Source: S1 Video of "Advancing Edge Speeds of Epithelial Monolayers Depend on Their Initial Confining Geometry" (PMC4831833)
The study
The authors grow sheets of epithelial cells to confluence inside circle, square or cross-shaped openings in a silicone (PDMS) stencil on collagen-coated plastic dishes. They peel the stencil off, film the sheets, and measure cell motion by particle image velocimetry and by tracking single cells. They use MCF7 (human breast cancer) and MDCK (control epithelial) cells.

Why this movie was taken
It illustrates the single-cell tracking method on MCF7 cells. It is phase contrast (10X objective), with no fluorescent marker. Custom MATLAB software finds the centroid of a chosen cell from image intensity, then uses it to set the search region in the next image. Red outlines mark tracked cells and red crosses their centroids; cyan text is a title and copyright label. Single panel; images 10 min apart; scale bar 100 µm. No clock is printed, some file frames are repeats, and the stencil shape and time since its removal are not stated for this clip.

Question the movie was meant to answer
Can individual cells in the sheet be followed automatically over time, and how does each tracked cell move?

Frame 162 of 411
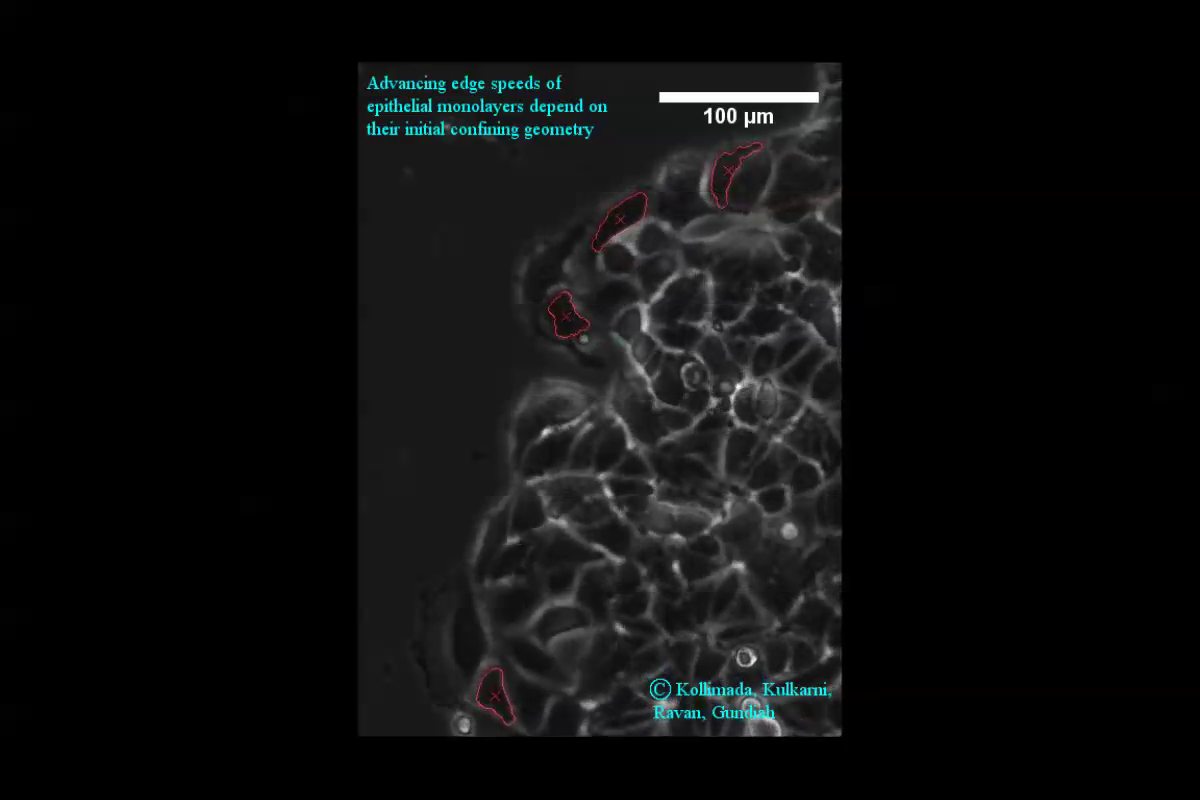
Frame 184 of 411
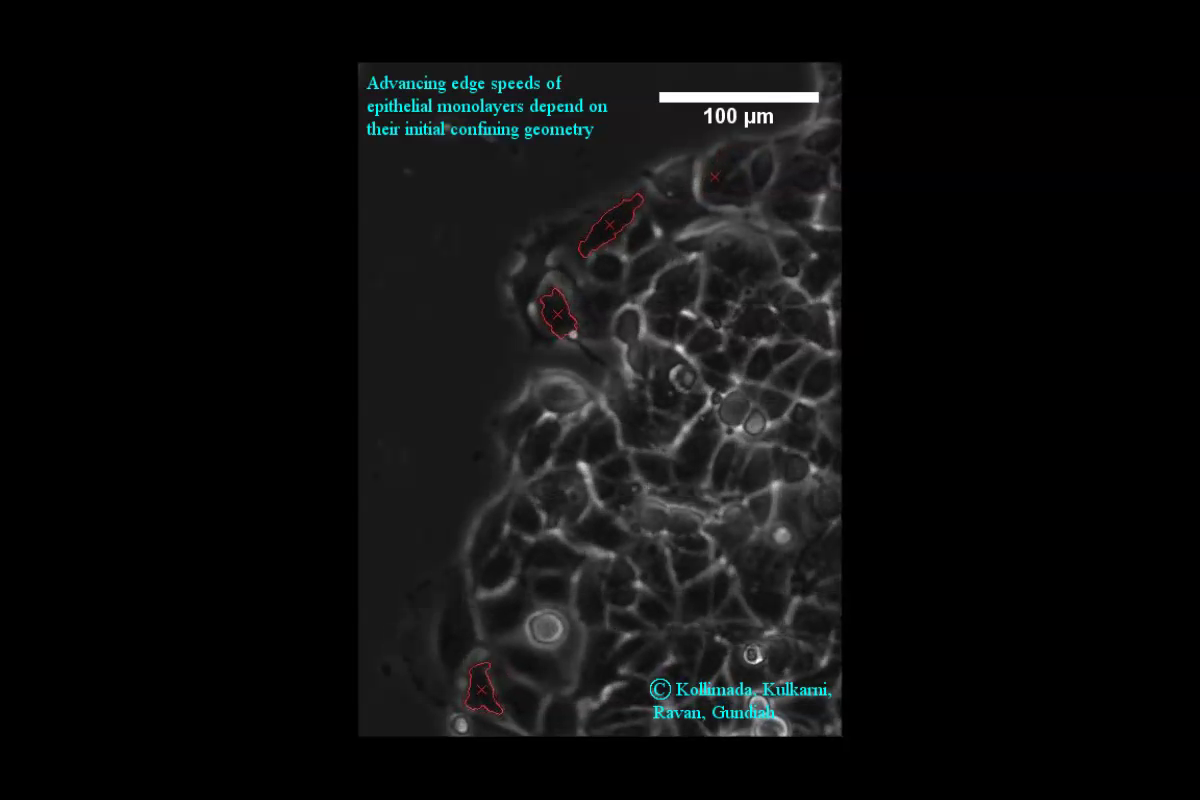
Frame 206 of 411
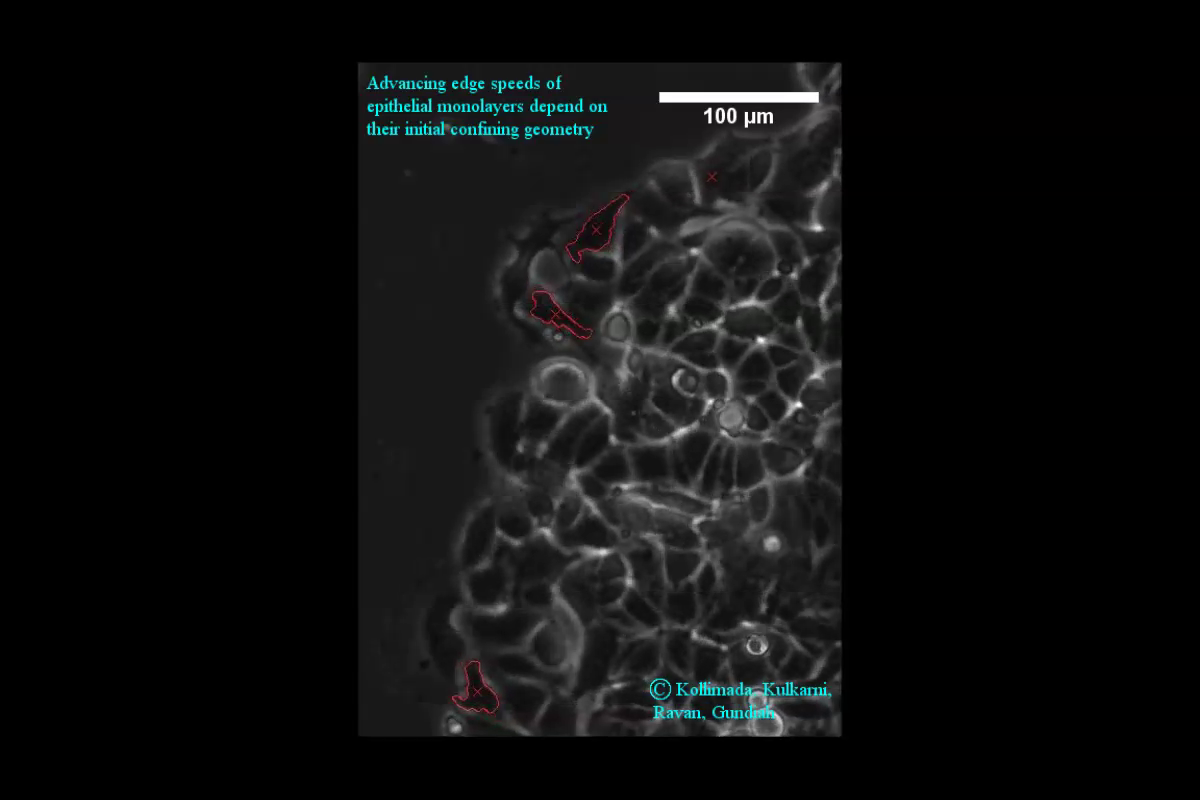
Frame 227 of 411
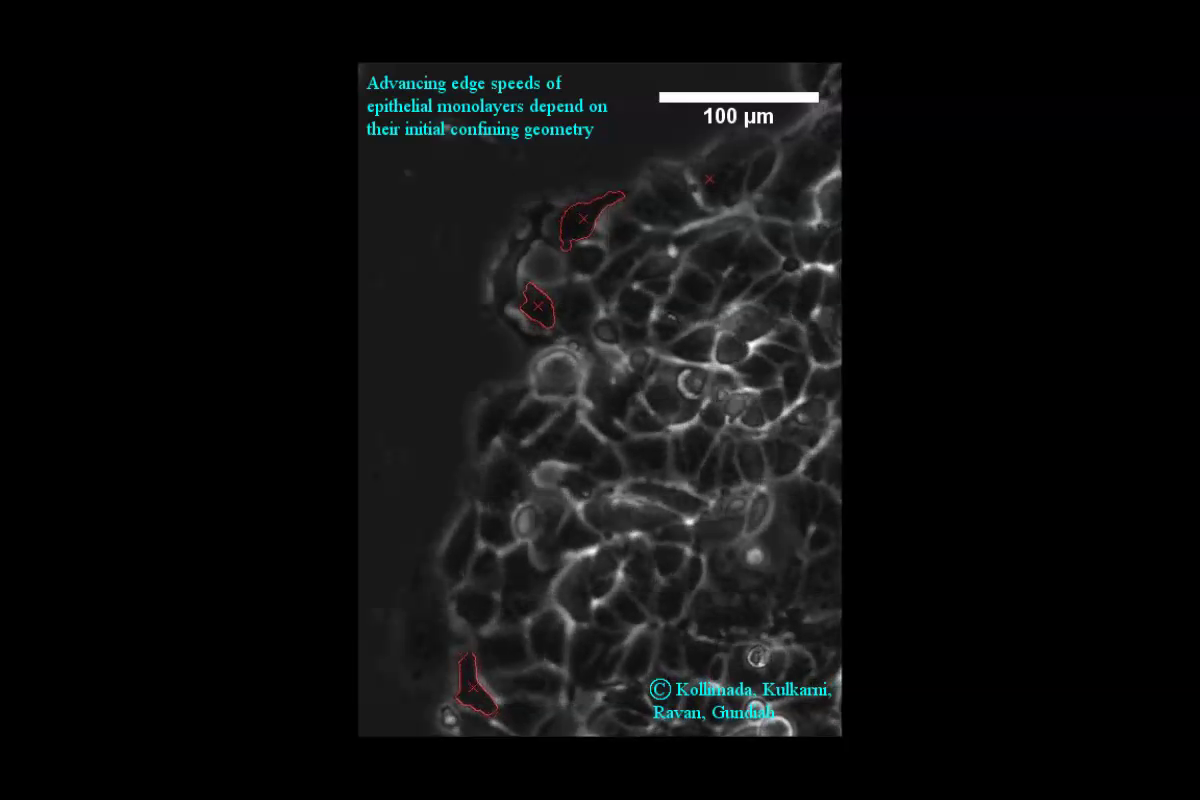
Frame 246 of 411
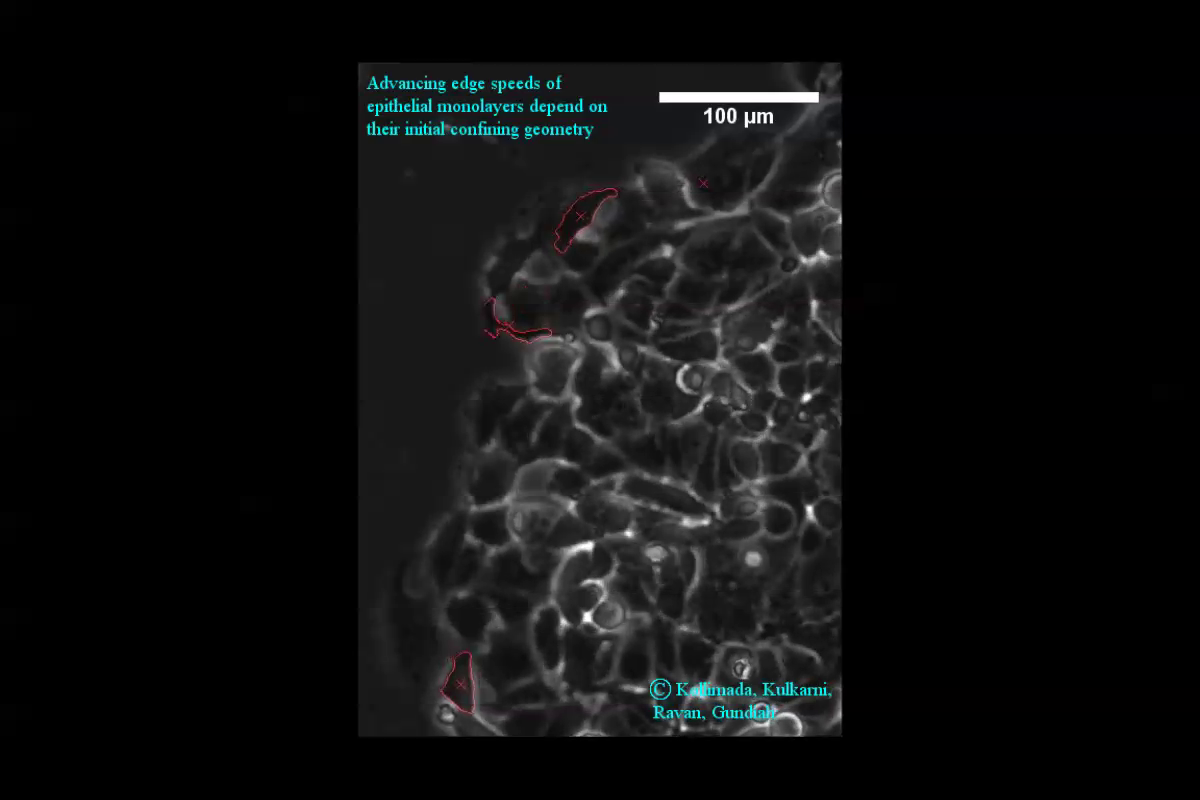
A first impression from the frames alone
A long-lived ring inside a cell that becomes an eccentric bright crescent, shrinks and fades. Seen: a sharp ring stands out by 141, shows a one-sided bright crescent from about 211 to 316, then weakens from 335 and loses its sharp outline by 386-395. It emerges from a granular, concentric, domed cell at 82-126. The sequence from overlapping cells to enclosed ring to crescent to loss fits engulfment with slow degradation. A vacuole or a cell lying above or below also fits. Established: cell-in-cell structures occur in MCF7.

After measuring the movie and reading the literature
A breast cancer cell apparently swallows its neighbour
In one filmed event in a spreading sheet of breast cancer cells, a rounded cell appears to be wrapped by its neighbour and then sits for about 16 hours in a bubble of nearly constant size whose bright rim brightens, swings round and fades, leaving a small lump.

No marker, depth or perturbation test exists in these movies, so enclosure, death and digestion are inferred. What follows is one closely followed object, plus one coarsely sampled similar crescent in the same colony.

Behind the bay, a domed cell at 57-71 becomes a rounded body with a bright rim about 16-19 µm across and a hooked lip (74-100). The rim nearly closes at 102, and the content is granular at 105-126. From 131-141 a dark-rimmed ring with a bright core lies inside a larger cell's outline. A crescent on one side, visible by 138-148, brightens from grey level 126 to 237 and falls to 100 by 369-395, with little background change.

Some measurements go against the observation as written. The crescent starts well before 211. The ring does not shrink gradually: bin medians stay at 15.7-17.0 µm to about frame 366, then the rim breaks up while the core remains. What the reader missed is that the crescent turns about 92 degrees counter-clockwise, while the surrounding tissue turns 15-20 degrees. The centres were hand-placed, and one time bin runs backwards.

S1 is a crop of S2, at one fixed position with correlation 0.85-0.93 at 11 of 11 time points. This dates the clip to about 11.7-40 h after release. S2 confirms the object but is not an independent repeat; it adds that a lump persists to 48 h. A second crescent in S2 also fades to a lump, but it is smaller, turns the other way and was not seen to form. The S5 ring lasts 35 h unchanged and does not match. MDCK and blebbistatin movies were sampled too thinly to be negatives.

The best explanation is cell-in-cell engulfment with slow degradation, about 75% likely, with entosis more likely than uptake of a dying cell. Order and timing fit the nearest paper, PMC5624876, which followed 13 MCF7 pairs: 9 inner cells were degraded, the last stage exceeded 24 h, and remnants persisted. MCF7 also do this untreated in PMC5505699, and long-lived fluid vacuoles occur in senescent engulfing MCF7. A lumen or an overlying cell remains possible.

In the source paper, Figs 2, 3, 5, 8, 10 and 14 were viewed and none reports the event. Fig 8B has unlabelled, compatible actin-ringed nuclei. The finding is therefore a further example of published biology. Only the turning crescent was not found in print, and it rests on one well-sampled object.

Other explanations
1. Uptake of an already dying cell (about 20%, included in the 75% for cell-in-cell). For: granular content at 105-126. Against: smooth rounded body without obvious blebbing at 57-100. Seen in phase only; no death marker.
2. Fluid vacuole or intracytoplasmic lumen with debris (about 12%). For: steady 16 µm width, bright rim. Against: arises from a cell-sized rounded body with a lip, and a compact core outlives the rim.
3. Rounded cell or debris above or below the sheet (about 12%). For: no depth information; the S5 ring may be such an object. Against: stays in one cell outline for about 20 h and its content changes. Turning relative to the tissue (92 against 15-20 degrees) does not separate this from a vacuole.
4. Focus, compression or overlay artefact (under 2%). The object appears in separately encoded S2 at matching place and times; this excludes an encoding fault, not a shared optical effect.
5. Mitosis of the inner cell as trigger. A neighbour rounds at 74-100 and divides at 102-107, but it is not the enclosed body: no support here.

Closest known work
Nearest: PMC5624876 (opened): entosis in unperturbed adherent MCF7 and A431; 13 MCF7 pairs in time-lapse, 9 inner cells degraded, 4 exited; five stages; vacuole reduced at stage V; remnants persist. Same: cell line, adherent culture, order, time scale, remnant. Differs: hourly images, no sheet-edge release. Left as new: only the turning of the crescent, not mentioned in the passages read (its figures were not viewed).
PMC5505699 (opened, passages): MCF7 undergo adherent entosis in basal conditions, coincident with division. Differs: division of the inner cell not seen here.
PMC10669708 (opened, passages): doxorubicin-senescent MCF7 engulf neighbours; medium-density vacuoles persist 12-15 h after clearance, then shrink over about 15 h. Same: long-lived fluid vacuole. Differs: drug treatment.
PMC7822940 (abstract opening only, not opened): vacuole pH drops in cell-in-cell death.

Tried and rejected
First circle fit locked onto the core: discarded. Second often hit its 20 µm limit; its sizes are not used. Axis-profile widths are used as bin medians only, and its crescent angles were scattered (for example 107 at 15-17 h, IQR 101-160); a check re-measured them. Rejected: shrinkage of the ring before about frame 366; mitosis of the enclosed cell; S5 ring as a repeat; rotation carried wholly by the sheet (measured 15-20 degrees); a shared turning direction in the two S2 crescents. Searches for rotation inside entotic vacuoles: no match.

